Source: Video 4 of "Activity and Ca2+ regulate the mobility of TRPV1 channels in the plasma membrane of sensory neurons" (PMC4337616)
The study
TRPV1 is a calcium-permeable channel opened by capsaicin. The authors image calcium entering through TRPV1 at the cell footprint, in isolated mouse dorsal root ganglion neurons and in cell lines, to follow the activity and position of channels.

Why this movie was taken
F11 cells, a hybridoma of dorsal root ganglion cells and neuroblastoma, were tried as an alternative to primary neurons. The cell is transfected with TRPV1-tagRFP and filmed by TIRF microscopy, which lights only about 100 nm above the coverslip. The grey signal should be Fluo-4, a dye that brightens when calcium rises, loaded by whole-cell patch pipette (held at -40 mV) with the calcium buffer EGTA. Capsaicin (100 nM) is perfused in a calcium-containing bath; by the methods, imaging begins with perfusion. Single panel, 20 frames per second, clock 0.00 to 9.95 s. Scale bar 5 µm. The white arrow, added by the authors, marks a site in a cell process.

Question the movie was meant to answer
How does the calcium signal in the footprint and processes change in time and space with capsaicin, and do any local signals keep or change their position?

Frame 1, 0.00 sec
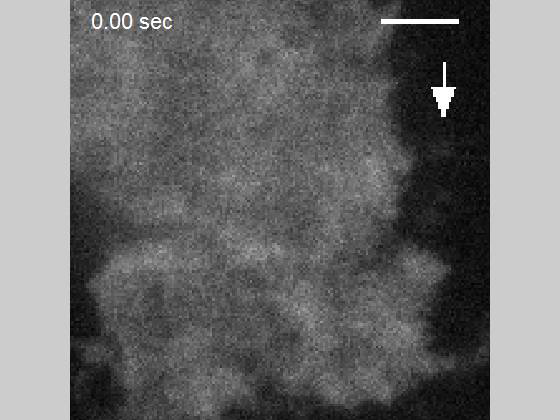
This F11 cell, a sensory neuron-neuroblastoma hybrid, is pressed against the glass, and its footprint carries TRPV1 in the plasma membrane. TRPV1 is a tetrameric cation channel. Capsaicin crosses the membrane, binds within the channel's transmembrane region and opens the pore, and at -40 mV calcium is driven steeply inward. Each open channel should feed a small calcium plume, which Fluo-4 reports. EGTA binds calcium too slowly to abolish the signal at the pore mouth, but it limits spread, so a local signal should stay close to its source. At 100 nM, capsaicin is probably well below saturating, so channels may open intermittently rather than all together. The experiment asks where calcium enters, and whether those sites stay put or travel with the channels.

At time zero the cell appears to be near rest. Fluo-4 gives a modest, diffuse signal across the lobed footprint, with no sharp point standing out as an entry site. The broad mottling probably reflects how closely the membrane approaches the glass and how much dye lies within the thin illuminated layer, rather than channel activity. Thin processes leave the margin; the one near the arrow is barely detectable, so it has little dye in the layer, low calcium, or both. The frame does not reveal the TRPV1 distribution itself.

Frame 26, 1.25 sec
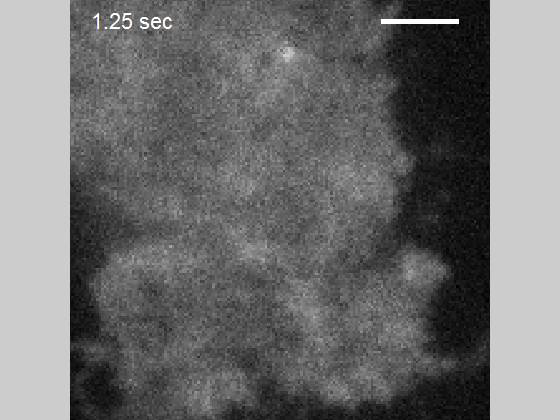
Calcium has begun to enter at a few separate places, each for only a moment. A patch in the middle of the lower footprint lights at 0.90 s, is dark at 0.95 s, and lights again at 1.00 s and 1.10 to 1.15 s in about the same place. A broader area near the right margin brightens briefly around 0.85 and 1.15 s. The sharpest event is an interior Fluo-4 spot, about 0.9 µm across, in the upper footprint, faint at 1.20 s and bright at 1.25 s. The process the arrow marked stays dim.

On and off steps within one or two 50 ms frames, returning to one place, fit one TRPV1 channel or a few close together opening as the first capsaicin arrives. The spot would be far wider than the pore because calcium-bound dye diffuses outward and optical blur adds to it. EGTA and dilution should keep the calcium from spreading at full strength: the whole footprint has risen only about 3 percent. Release from endoplasmic reticulum near the membrane could also make local spots and is not excluded.

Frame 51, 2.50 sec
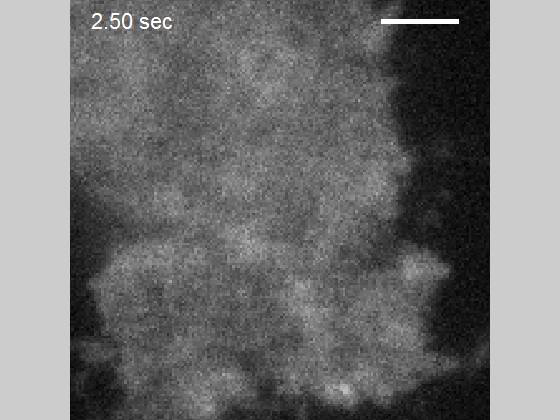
Calcium entry is now brief and scattered over the footprint and has reached the processes. The first interior spot is gone by 1.30 s, and in that same 50 ms frame a much narrower spot, about 0.45 µm across, appears 1.3 µm away and lasts until about 1.65 s. That jump is far too fast for a diffusing membrane protein, so these are two sources; the narrow one could be another channel, or a fluorescent vesicle touching the membrane.

The lower-margin site flickers from about 1.05 s, is bright around 1.65 s, off at 1.80 to 1.85 s, and then mostly on from 2.00 s within about 0.2 µm of the same place. A second spot 1.6 µm from it lights near 1.35, 1.65 and 1.85 s. Another interior site flickers between 1.70 and 2.35 s. This repeated gating in place favours nearly stationary TRPV1 channels or small clusters, although store-release sites could also repeat.

The arrowed process lights in single frames at 2.00 and 2.15 s, as a thin rod with the same outer end both times and dark in between. A channel opening for tens of milliseconds in so small a volume would do this; a process moving toward the glass is unlikely to. The process by the lower-left lobe flashes at 1.35 to 1.50 s. The footprint has meanwhile risen by about a tenth, so some of the entering calcium is already escaping local buffering.

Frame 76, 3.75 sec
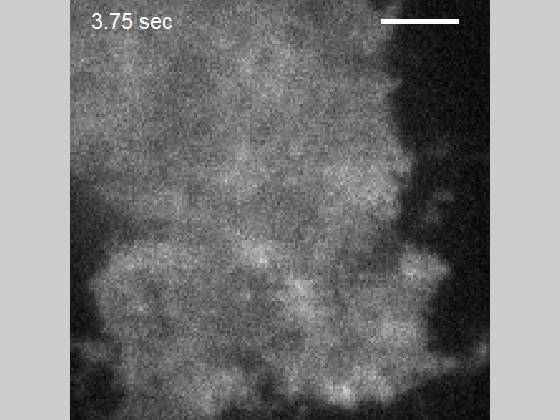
Calcium entry is now recruiting more sites, some last longer, and the arrowed process is gating strongly. The mid-footprint patch that flickered earlier rises from about 2.45 s and then stays bright, dipping only partly near 3.75 s, with its peak held within about 0.2 µm. Entry for over a second at one place fits repeated openings of a tethered TRPV1 channel or cluster better than one store release. A neighbouring patch 3.0 µm away switches on at 3.65 s, so these are separate sources. The lower-margin site is on until 3.00 s, off at 3.10 to 3.20 s, and on again in the same place, as a gating source would be. An interior site flashes at 3.50 and 3.70 s where it flickered before.

In the arrowed process the thin rod, ending about 4 µm beyond the cell margin, lights weakly at 3.30 s and strongly at 3.40 and 3.50 s, and is almost dark in the frames between. The outline matches the earlier flashes. Calcium therefore probably rises and clears in this tiny volume within 50 ms as a channel opens and closes, and the process itself stays put.

Between the sites, Fluo-4 has climbed to about 1.2 times its starting level over the footprint. Buffering keeps the sharp signals local but no longer absorbs all the entry.

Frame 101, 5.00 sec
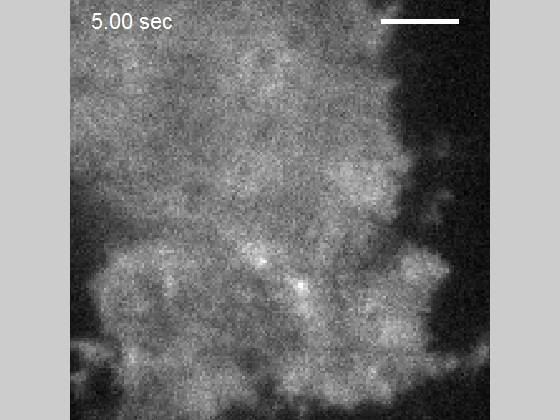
Calcium entry persists at a few anchored places while other sites switch on and off. The two mid-footprint patches stay 3.0 µm apart. The earlier one remains bright throughout with small dips. The later one is lost briefly at 3.90 s, fluctuates, and is strong again from about 4.70 to 5.00 s. Neither peak moves measurably, so the TRPV1 channels or clusters behind them are probably tethered. The earlier patch sits on an elongated glow, perhaps a membrane fold or a place where the cell lies closer to the glass.

The interior site that has flickered since 1.70 s flashes again at 4.10 s and around 4.60 s in the same place, so one fixed source has now reopened many times over about three seconds. The lower-margin site switches off at about 4.05 s and stays quiet, through closure, desensitization or loss of the channel.

The process beside the lower-left lobe brightens from about 4.1 s and fluctuates up to 5.00 s, in the place where it flashed near 1.4 s. Local entry explains this repeat better than a change in contact with the glass. The arrowed process is dark. The footprint as a whole reaches about 1.3 times its starting level, rising faster than before, so entry is gaining slowly on EGTA and dilution.

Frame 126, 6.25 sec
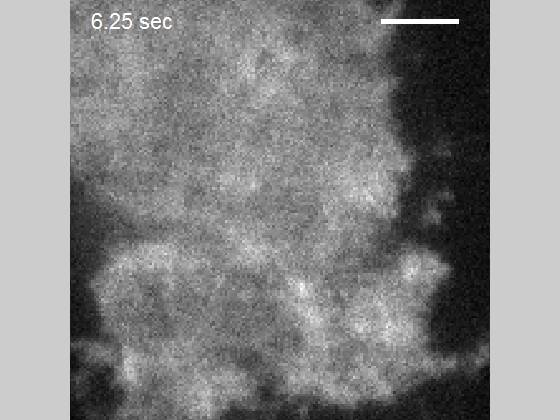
Calcium entry at the two mid-footprint sites is losing its continuity, and they behave independently. The later site stays bright to about 5.45 s, drops out by 5.50 s and does not return by 6.25 s. The earlier site steps down near 5.30 s, is almost lost around 5.80 to 5.90 s, and recovers by 6.00 s within about 0.2 µm of its former position. A shared rise in calcium would not separate them this way. The return supports TRPV1 channels held in place that close and reopen, though store release at a fixed site remains possible.

The elongated glow beside the recovering site persists through its dim phase, so it probably reflects membrane shape or dye thickness as well as entry. By 6.25 s the lower-right lobe also shows a broader Fluo-4 rise, several micrometres across, perhaps from several overlapping or slightly deeper sources. The lower-left process dims just after 5.00 s. The inner part of the arrowed process brightens for about 0.1 s near 6.15 s while its outer part stays dark.

The footprint between sites keeps climbing, to about 1.5 times its starting level. Individual sites can close while the cell's calcium still rises, so the general rise must come from many sources together, some of them too weak or deep to see.

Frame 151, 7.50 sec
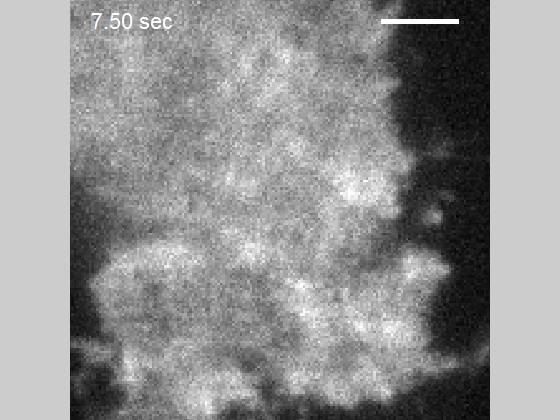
Calcium entry is strengthening at several sites, and the general rise that began early is speeding up: by 7.50 s Fluo-4 over the footprint is about 1.8 times its starting level. Entry is outrunning EGTA and dilution into the cytosol, although store release could add calcium.

The broad patch near the right margin brightens beyond its surroundings at about 6.45 s and stays high through 7.50 s, so entry there is sustained, probably through several neighbouring TRPV1 channels whose plumes merge. The elongated mid-footprint area and the lower-right lobe peak together near 7.10 s, then partly fall back. An isolated spot just off the right margin, probably a small separate contact of the cell with the glass, brightens from about 6.1 s and fluctuates strongly after 6.9 s.

The sharpest event is an interior flash about 2 µm wide. It is weak at 7.20 s, intense in the single frame at 7.30 s and absent at 7.35 s, with weak activity at 7.40 s. It lies where the interior site flickered between 1.70 and 4.65 s. One fixed place has therefore been active on and off for more than five seconds, which favours an anchored channel or small cluster. The large, 50 ms flux could be several channels opening together; a store-release puff would look similar.

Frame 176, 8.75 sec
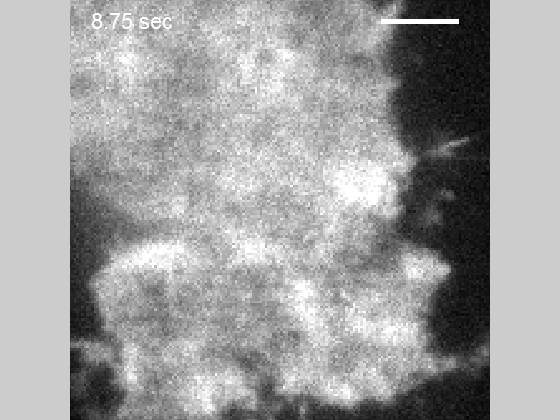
Calcium entry is now opening in the arrowed process for about a second while the footprint keeps rising. The inner part of the process brightens from about 7.5 s, and the thin outer rod from 7.65 s, reaching full strength by about 7.75 s. Its outer end lies in the same place as in the flashes at 2.00, 2.15 and 3.30 to 3.50 s, about 4 µm beyond the margin. The earlier single-frame openings have become sustained, as expected if capsaicin now holds a channel there open for longer or more channels have joined. The unchanging outline argues against the process moving toward the glass. The isolated spot nearby fades from about 8.1 to 8.5 s, so it and the process do not follow the cell's general rise.

Over the footprint, Fluo-4 reaches about 2.1 times its starting level at a steady pace. The right-margin patch still has its own timing: its interior loses contrast near 8.1 to 8.5 s while its edge stays bright, and it recovers by 8.75 s, as neighbouring channels alternating would do. The band on the upper border of the lower-left lobe now looks prominent, but it has only kept pace with its surroundings. It probably marks close contact or thicker dye, amplified by the shared rise, so no new entry site is needed there.

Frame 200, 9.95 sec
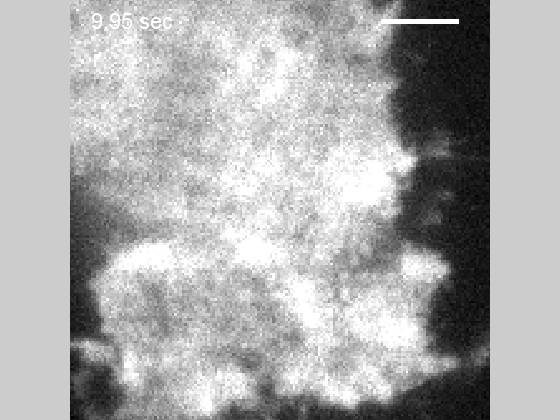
Calcium is still rising as the movie ends, from about 2.1 to 2.4 times the starting Fluo-4 level, at much the same average pace as in the interval before. The rise has become a shared one: most of the footprint has grown by a similar factor, and areas bright at the start remain the brightest. The mid-footprint places and the right-margin patch lose contrast against their surroundings. About a tenth of the footprint is at display maximum by 9.95 s, so some lost contrast is clipping and single channels can no longer be separated. Many open TRPV1 channels feeding a cytosol whose EGTA is being outrun would produce this; release from stores could contribute.

The arrowed process splits into two behaviours. Its thin outer rod dims in place, without clearly travelling, until it is almost gone by about 9.25 s. Its inner part, about 2 µm from the margin, brightens over the same time to a peak near 9.45 s and stays lit. One source near the tip probably closed as another opened nearer the cell. A channel moving inward would also shift the signal, by over 1 µm in about half a second, which is fast for a membrane protein. Lifting of the tip is possible, but the rod had switched on and off earlier without changing outline. The cell shows no overall recovery, so any desensitization has not yet outweighed channel opening.

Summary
Capsaicin opens TRPV1 in the plasma membrane, calcium flows in down a steep gradient at -40 mV, and Fluo-4 reports it near the coverslip. EGTA and the cytosol limit spread, so sparse openings appear as local spots. This F11 cell began near rest. A mid-footprint site flickered from 0.90 s, brief interior spots followed from 1.20 s, and a lower-margin site gated in place until about 4 s. From about 2.45 s the mid-footprint site stayed active, joined at 3.65 s by a neighbour 3.0 µm away. The neighbour switched off by 5.50 s, while the first dipped and recovered. An interior site first lit at 1.70 s and gave its strongest flash at 7.30 s. The arrowed process flashed in single frames at 2.00, 2.15 and 3.30 to 3.50 s, then lit for over a second from 7.65 s. Beneath these events the whole footprint brightened gradually, to about 1.1 times its starting level at 2.50 s, 1.3 at 5.00 s, 1.8 at 7.50 s and 2.4 at the end. Probably more channels opened as capsaicin accumulated and entry outpaced buffering, although store release could contribute. No overall recovery was seen.

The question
The movie answers partly. In time, brief local signals and a slow footprint-wide rise run together from the first seconds; the rise steepens until about 7 s and then continues nearly steadily. In space, several sites reopen within a few tenths of a micrometre: the lower margin (1.05 to 4.0 s), the mid-footprint site (0.90 to about 8.6 s) and the interior site (1.70 to 7.30 s). The arrowed process is the clearest case, because its thin outer part switches on and off between single 50 ms frames with the same outline, and later stays on until about 9.25 s. I saw no convincing travelling spot in the footprint. In the process, the late shift of signal toward the cell could be two sources exchanging or one channel moving. Without the tagRFP image or controls, the sources cannot be proved to be TRPV1.

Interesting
1. The late bright areas largely match areas already brighter at the start, and most of the footprint grew by a similar factor, about 2.1 to 2.7. Many apparent late "sites", such as the lower-left band, are therefore probably places of close contact or thicker dye, amplified by a shared rise. I am fairly sure of the match, less of its cause. Dividing by a calcium-insensitive cytosolic dye would test it.

2. The footprint-wide rise begins within the first seconds, when few sites are visible, and it continues while individual sites close. Many unseen channels, slow saturation of EGTA, store release, or Fluo-4 still entering from the pipette could contribute. The early start is clear; the mechanism is a guess. Membrane current recorded through the same pipette, with and without thapsigargin, would separate entry from release, and a recording without capsaicin would measure dye loading.

3. The arrowed process goes from single-frame flashes to more than a second of signal, independently of the cell. In so small a volume, one channel could fill the tip with calcium in a frame and lose it as quickly. I am confident of the switching and of the fixed outline, and unsure whether one channel or several are involved. Imaging the tagRFP-tagged channel in the process alongside Fluo-4 would show how many there are and whether any moves inward after 8.75 s.

